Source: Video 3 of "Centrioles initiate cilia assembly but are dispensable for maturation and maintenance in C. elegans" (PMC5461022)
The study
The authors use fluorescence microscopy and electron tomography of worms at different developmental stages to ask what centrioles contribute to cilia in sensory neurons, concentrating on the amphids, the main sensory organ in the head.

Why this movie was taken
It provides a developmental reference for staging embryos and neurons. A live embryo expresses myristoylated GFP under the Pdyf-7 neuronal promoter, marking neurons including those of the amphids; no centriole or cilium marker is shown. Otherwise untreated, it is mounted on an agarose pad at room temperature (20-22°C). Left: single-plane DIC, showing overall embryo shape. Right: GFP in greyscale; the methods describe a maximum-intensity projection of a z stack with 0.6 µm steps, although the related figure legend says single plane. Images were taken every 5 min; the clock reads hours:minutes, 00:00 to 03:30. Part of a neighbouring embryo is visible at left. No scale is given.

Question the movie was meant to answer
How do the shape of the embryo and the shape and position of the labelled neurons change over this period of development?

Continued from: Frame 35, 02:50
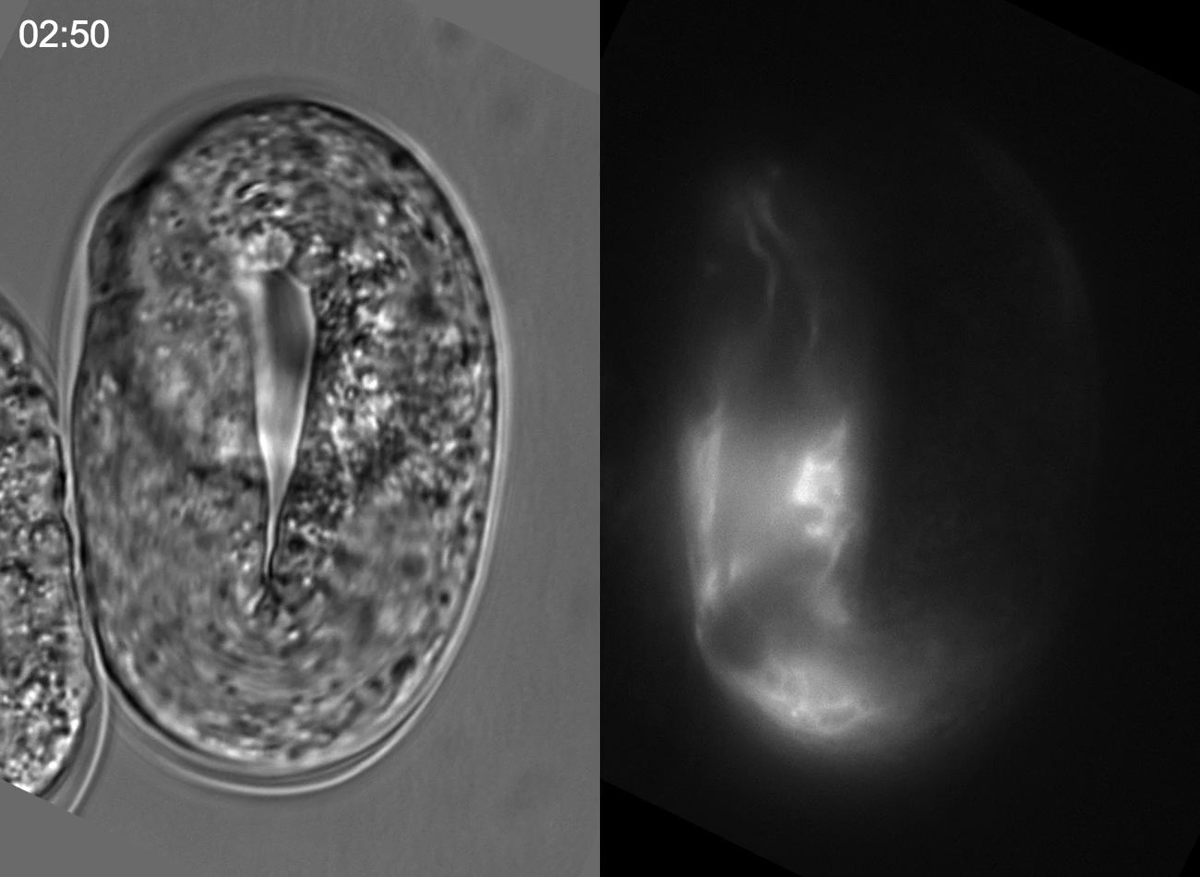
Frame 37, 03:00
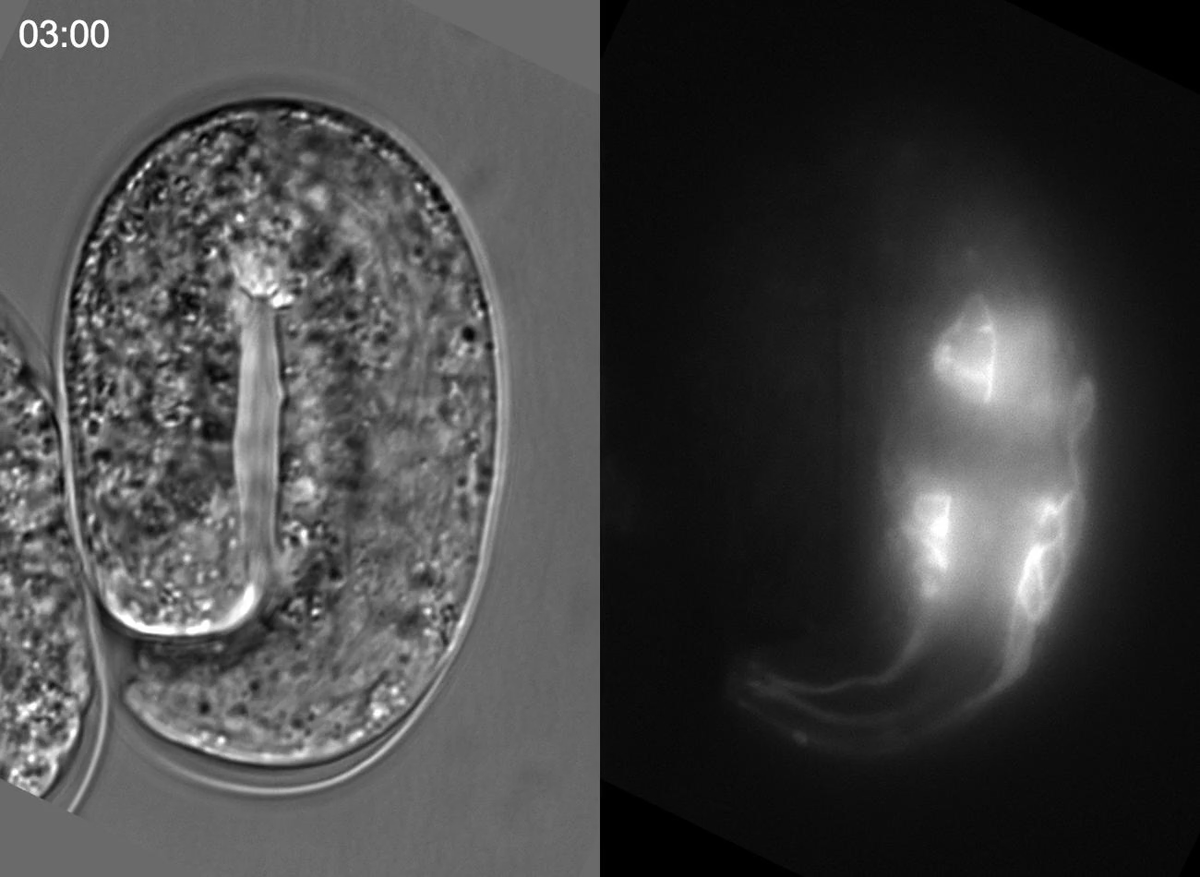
The embryo turns end for end again, mostly in the last five minutes. At 02:55 the head still points forward, but bends under a fold of body lying across the front of the shell; by 03:00 the nose curls beneath the blunt bend of the granular rear body at the opposite end. Muscle contraction again explains this speed. The extra fold suggests a longer body than one simple loop needs, and the labelled part of the head looks about a fifth narrower than at 01:35, as a lengthening body of constant volume should. Both fit continued elongation, probably by epidermis and muscle together, although posture prevents a direct length measurement.

The dendrites adapt to each bend. The inner one is sharply kinked at 02:55 while the outer ones run smoothly; at 03:00 both sides are smoother and converge at the nose, supporting slack between held ends.

On the outer flank, an elongated rear cell sends a strand forward past the outlined front cell bodies, apparently joining their dendrite bundle. That strengthens the rear groups' claim to include amphid neurons, though the strand could be an axon. The diffuse glow near the front fold at 02:55 may be tail neurons.

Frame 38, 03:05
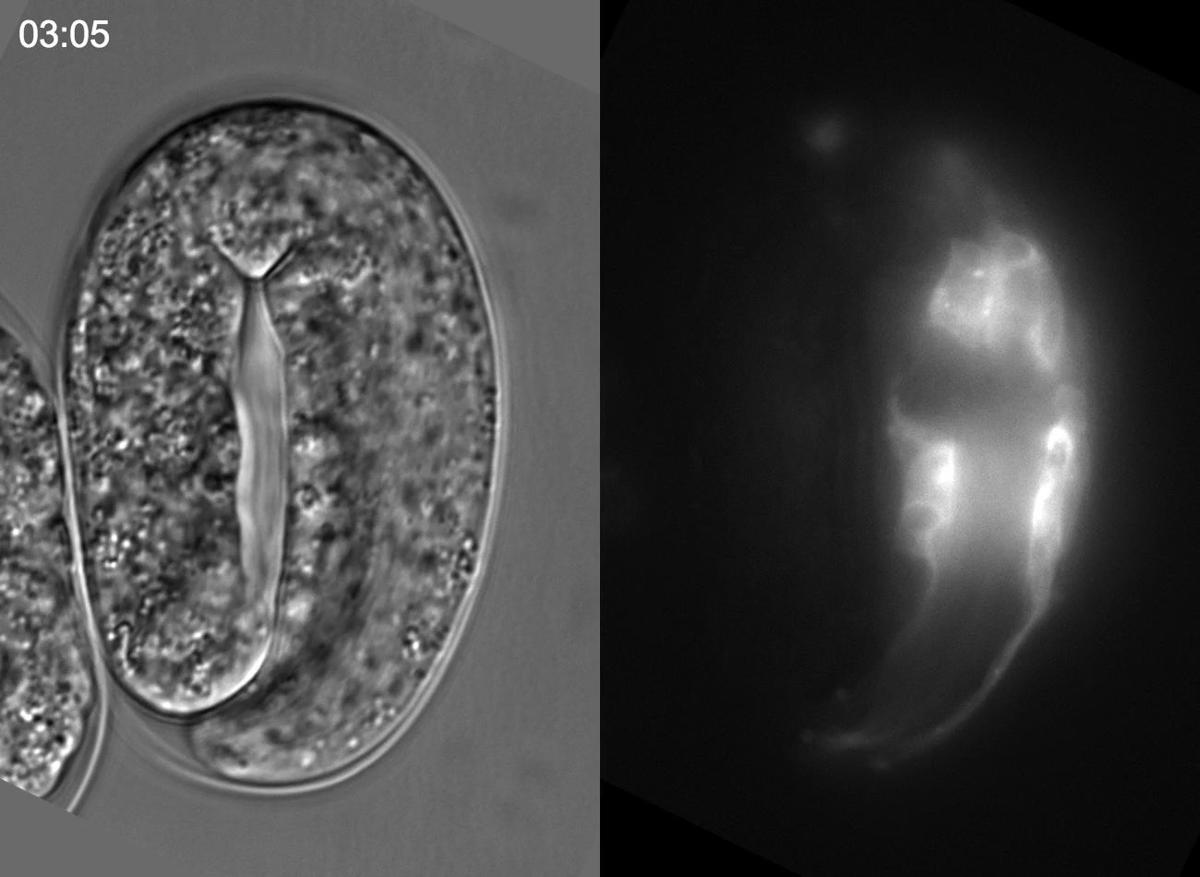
The embryo slides backward along its loop: the nose retreats along the shell wall, the front and rear neuron groups shift away from it toward the other end, and the blunt, granular bend of the rear body advances over the space the head has left. Movement of both body arms in a coordinated way within five minutes again fits muscle contraction. A Y-shaped cleft now ends the space between the arms, which suggests a tightly packed, lengthened body. A new faint spot beyond it may be tail neurons.

The outer dendrites keep a smooth path to the nose, where short bright endings persist, but the inner process fades from view. Neither side's span lengthens, so the backward shift of the cell bodies is transport with the head.

Rear neurons now appear as a broad group with outlines and puncta, separated from the front groups by a darker gap. In *C. elegans*, amphid cell bodies lie mostly behind the nerve ring, so this layout favours the rear groups as amphid candidates if the gap marks that region. A hooked projection into it could be an axon.

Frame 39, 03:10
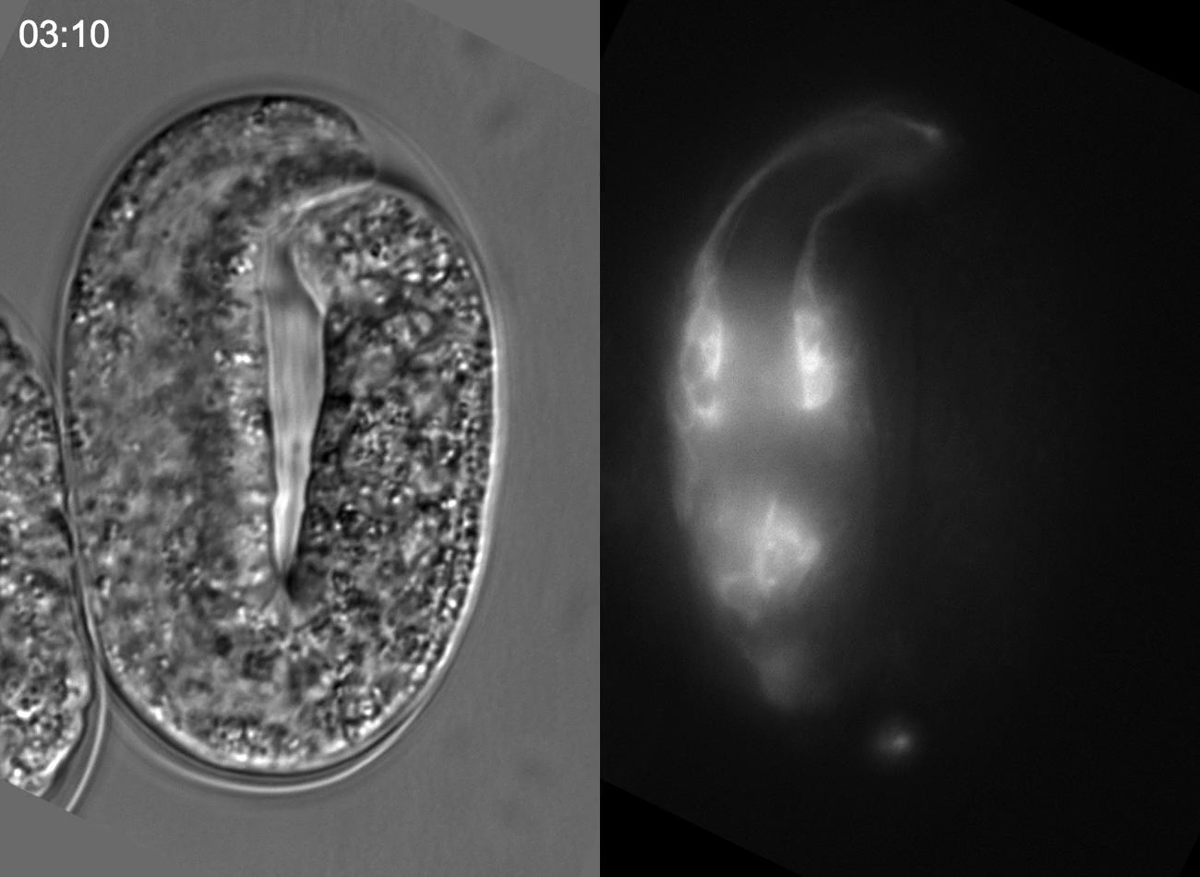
The embryo turns end for end again within five minutes, so the head now runs up the opposite arm of its loop and arches over the front of the shell, with the nose beyond the granular bend of the rear body. Head, neuron groups and folds keep nearly the same order and curl direction. The body therefore probably slid or rotated around the shell as a folded unit, driven by muscle, rather than flipping over. Net lengthening is not evident.

The dendrites keep their course through the turn. The outer bundle runs smoothly to a bright ending at the nose, and the inner process, faint before, reappears with a sharp bend and converges toward it. Their similar spans favour held ends over new growth.

The darker gap between front and rear neuron groups persists, which fits the nerve ring region, and a faint strand along the outer flank spans it. The hooked projection is no longer resolved. The isolated spot moved with the body and sharpened, so it is probably a labelled cell, perhaps a tail neuron.

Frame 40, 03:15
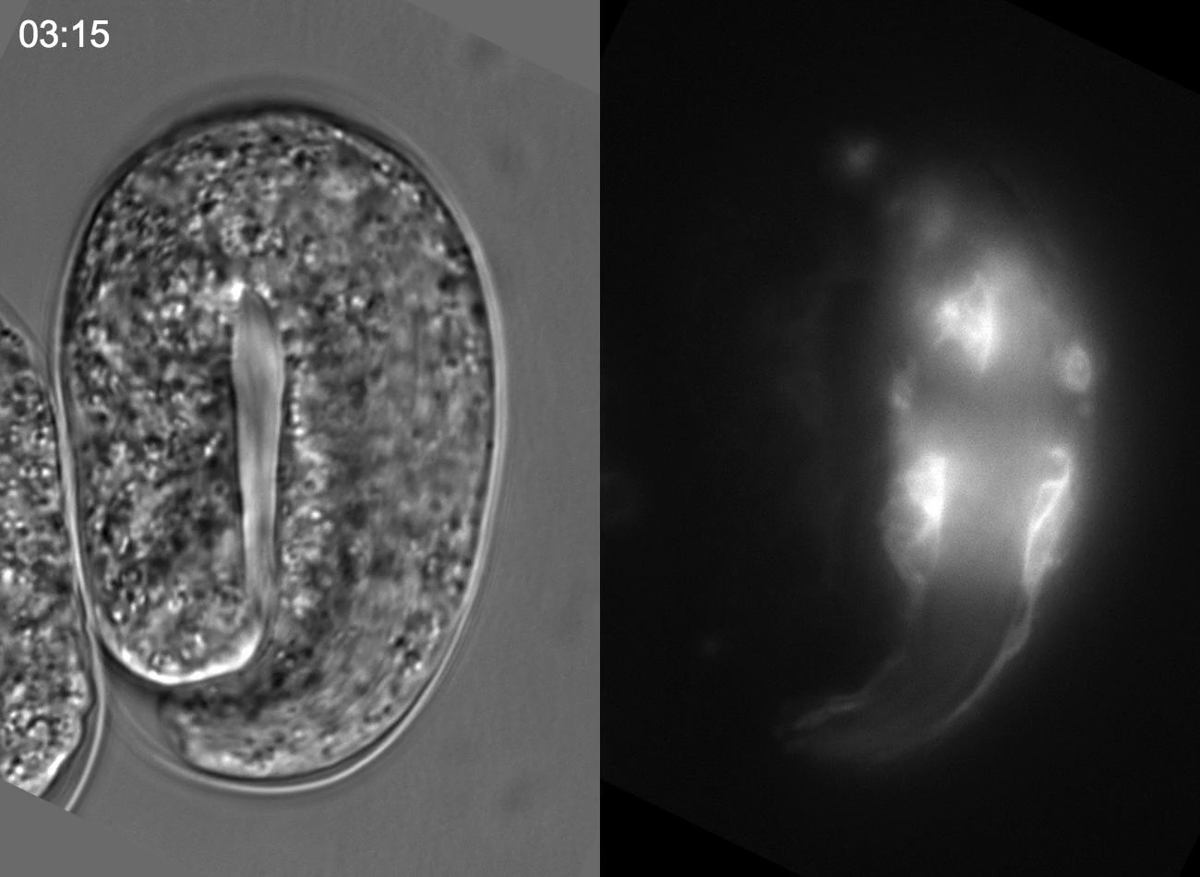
The embryo turns end for end again within five minutes, so its head now runs down the opposite arm and curls beneath the granular bend of the rear body. Nose, neuron groups, cleft and isolated spot keep their relative order and curl direction. This again fits muscle driving the folded body around the shell, with no clear lengthening.

The isolated labelled cell stays about as far behind the rear neurons, confirming that it belongs to the body, but whether it lies in the tail or along the trunk remains open.

The outer dendrite bundle stays continuous nearly to the nose with a slight wave, while the inner one fades, then reappears as wavy, paired strands near the tip. Spans are similar, fitting slack between held ends; the bright endings are probably out of focus.

A ring-like cell on the outer flank and a smaller labelled body on the inner flank now border the darker gap, probably exposed by a slight roll. Their position at the edges remains compatible with a central nerve ring.

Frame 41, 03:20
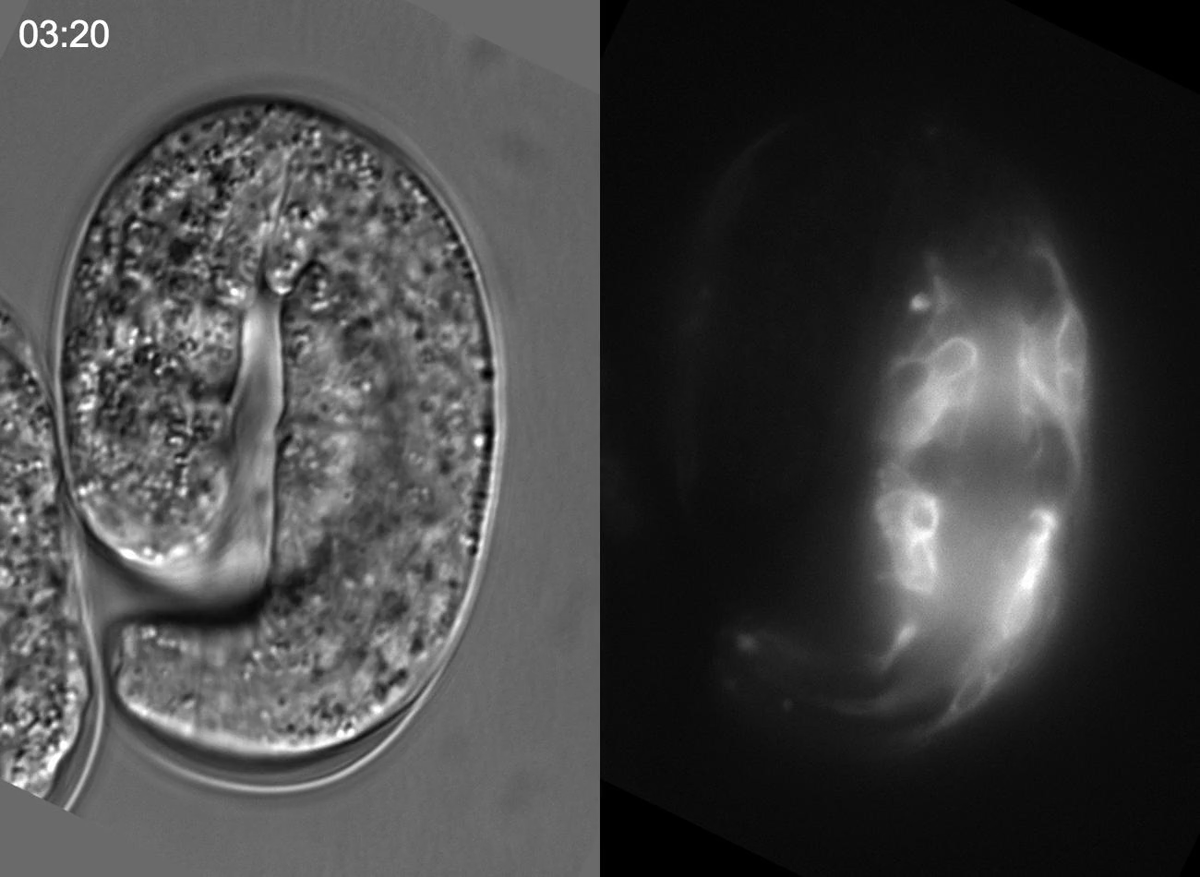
The embryo stays oriented the same way but reaches its head farther around the shell: the nose advances to the opposite wall while the granular bend of the rear body draws back, opening a wedge between them. Movement this quick again fits muscle contraction, with a roll bringing both flanks into view. A fine cleft and small fold now extend beyond the main space between the arms, fitting a tightly packed body.

The roll resolves the single bright rear mass into paired groups, so that mass was probably overlapping left and right cells. Membrane GFP outlines individual cell bodies, and on the outer flank a thin strand crosses the darker gap toward the front group. This favours passing dendrites of amphid neurons, although an axon remains possible.

Small bright spots stay at the nose as it advances, supporting held endings, but the dendrites are faint and partly out of focus, so lengthening cannot be judged. A bright spot behind the inner rear group may be a fragment or another cell; I cannot match it to the earlier isolated cell.

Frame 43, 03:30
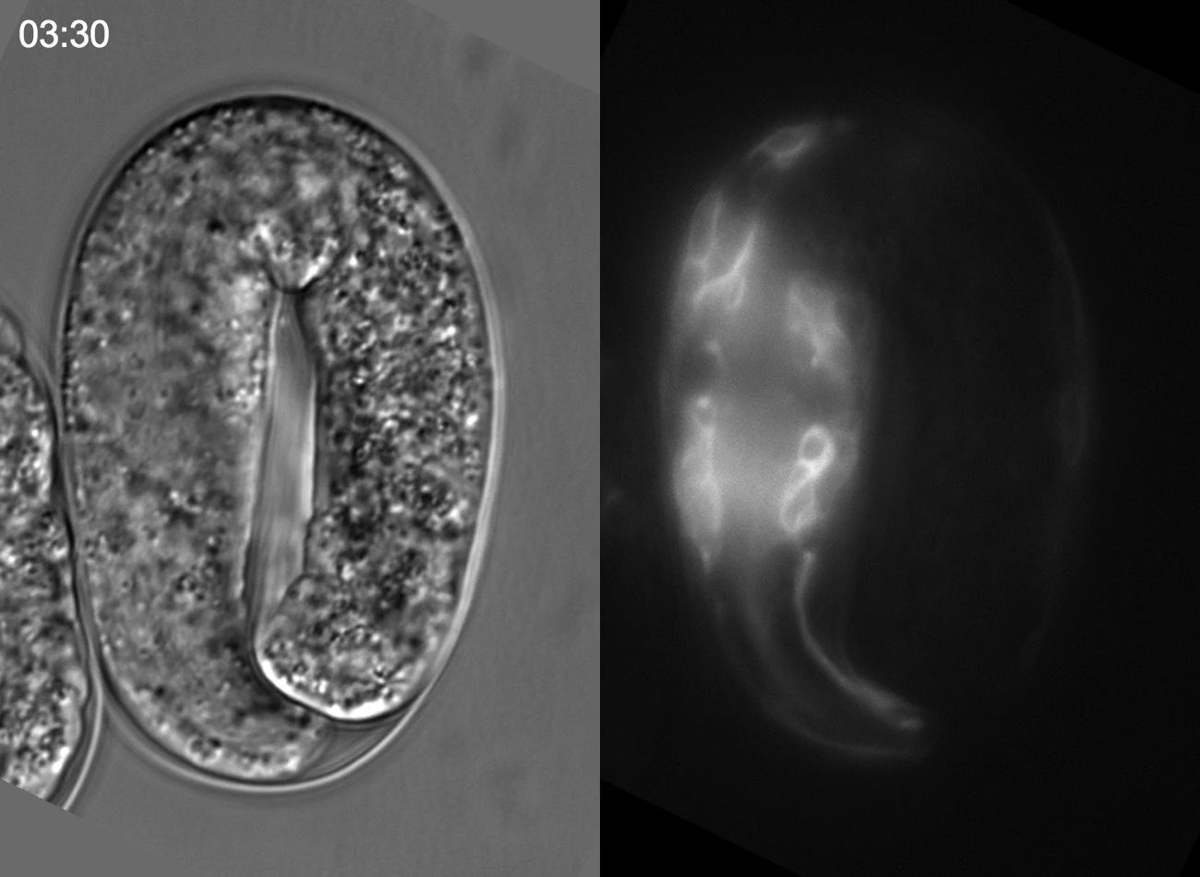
The embryo first pushes its nose farther along the opposite shell wall, then within the last five minutes appears as nearly the mirror image of its earlier posture. Its head and neurons now occupy the other arm, but the nose still tucks beneath the granular bend. This is the first clear reversal of curl direction, so it is not another slide around the loop. The folded body may have rolled over about the shell's long axis, or switched between ventral and dorsal coiling, a flip that dominates early embryo movement in other work (PMC9448323). Muscle contraction would drive either, and one time point cannot separate them.

The new view shows the inner dendrite bundle clearly, continuous from its front cell bodies to paired bright endings at the nose; a fainter outer bundle converges there. Cell bodies far behind endings held at the nose remain the best support for stretched, anchored dendrites, though growth is not evident here. Front and rear neurons keep their darker, probable nerve ring gap. A labelled cell trailing behind the rear group may be the earlier isolated cell. The faint outline and long strand in the returning arm resemble the trunk outline seen at 02:40, so they are probably not tail neurons.

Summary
Epidermal contraction, known from other work to drive early *C. elegans* elongation, probably squeezes this embryo into a thinner, longer body that must fold inside its fixed shell. It goes from comma (00:00) through about 1.5-fold (00:30) to about two-fold (01:20), then into a tightly folded loop. Labelled cells drift smoothly until 01:00, then change arrangement abruptly from 01:05, which probably marks the first muscle twitches. By 01:50–02:05 the embryo bends and turns within five minutes, and repeated slides and turns continue to 03:30, too fast for epidermal squeezing alone. Other work shows that muscle is also needed to elongate past two-fold (PMC9448323), so later lengthening should not be credited to the epidermis alone.

Dyf-7 promoter-active neurons begin as compact, tapered cells near the front of the head. Myristoylated GFP signal roughly doubles by 01:20 and changes little after about 02:00 when the head is seen in the same arm, probably through continued expression. Thin processes appear by 01:00–01:20, and long dendrites are clear by 01:50–02:05. From 02:10 to 03:30 the visible processes span roughly a third (inner side) to a half (outer side) of the shell's length without clear further growth. Paired front and rear cell groups lie well behind the nose, where dendrites converge. Signal stays there while the body bends, fitting anchored tips carried with the head, although anchorage and growth were not tested directly.

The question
Partly answered. Body shape is clear early: comma at 00:00, 1.5-fold at 00:30, about two-fold at 01:20. After that, folding and movement prevent reliable length staging. The labelled head looks about a fifth narrower by 03:00 than at 01:35, which fits further elongation, but a three-fold stage cannot be assigned from these frames alone.

Labelled head neurons change from wedge-shaped cells near the front (00:00) to cell bodies well behind the nose with long, converging dendrites (01:50, 03:00, 03:30). Labelled tail cells travel forward until about 01:35, swing with the tail until 02:00, then become hard to follow; faint outlines in the returning arm are more likely trunk cells. Rolling, five-minute sampling and the lack of single-neuron labels prevent secure measurement of dendrite growth or amphid identification. Centrioles and cilia cannot be assessed.

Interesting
1. Inner dendrites kink and outer ones run smoothly when the head bends (02:10, 02:55), while signal remains at the nose. This could mean that dendrites held at both ends tolerate slack and tension. Moderately sure. Test: image single labelled neurons rapidly in 3D, comparing wild type with *dyf-7* mutants and paralysed embryos.

2. A darker gap separates front and rear neurons as early as 01:35 and again in most views from 02:05 to 03:30, with strands crossing it. It could be the nerve ring, with rear amphid neurons, whose cell bodies lie behind it in *C. elegans* (PMC6748829), sending dendrites past front sensory neurons. Moderately sure of the gap, less of the identities. Test: add a pan-neuronal axon marker and amphid-specific labels.

3. Through many end-for-end turns the body keeps one direction of curl, which reverses clearly only at 03:30. The embryo could mostly be sliding around its own loop, with rarer roll-overs or switches between dorsal and ventral coiling. Low confidence, because paired flips could pass unseen between time points. Test: record at one-second intervals with markers for dorsal and ventral sides. Synaptic silencing should matter little so early, since *unc-13* embryos still flip normally (PMC9448323).

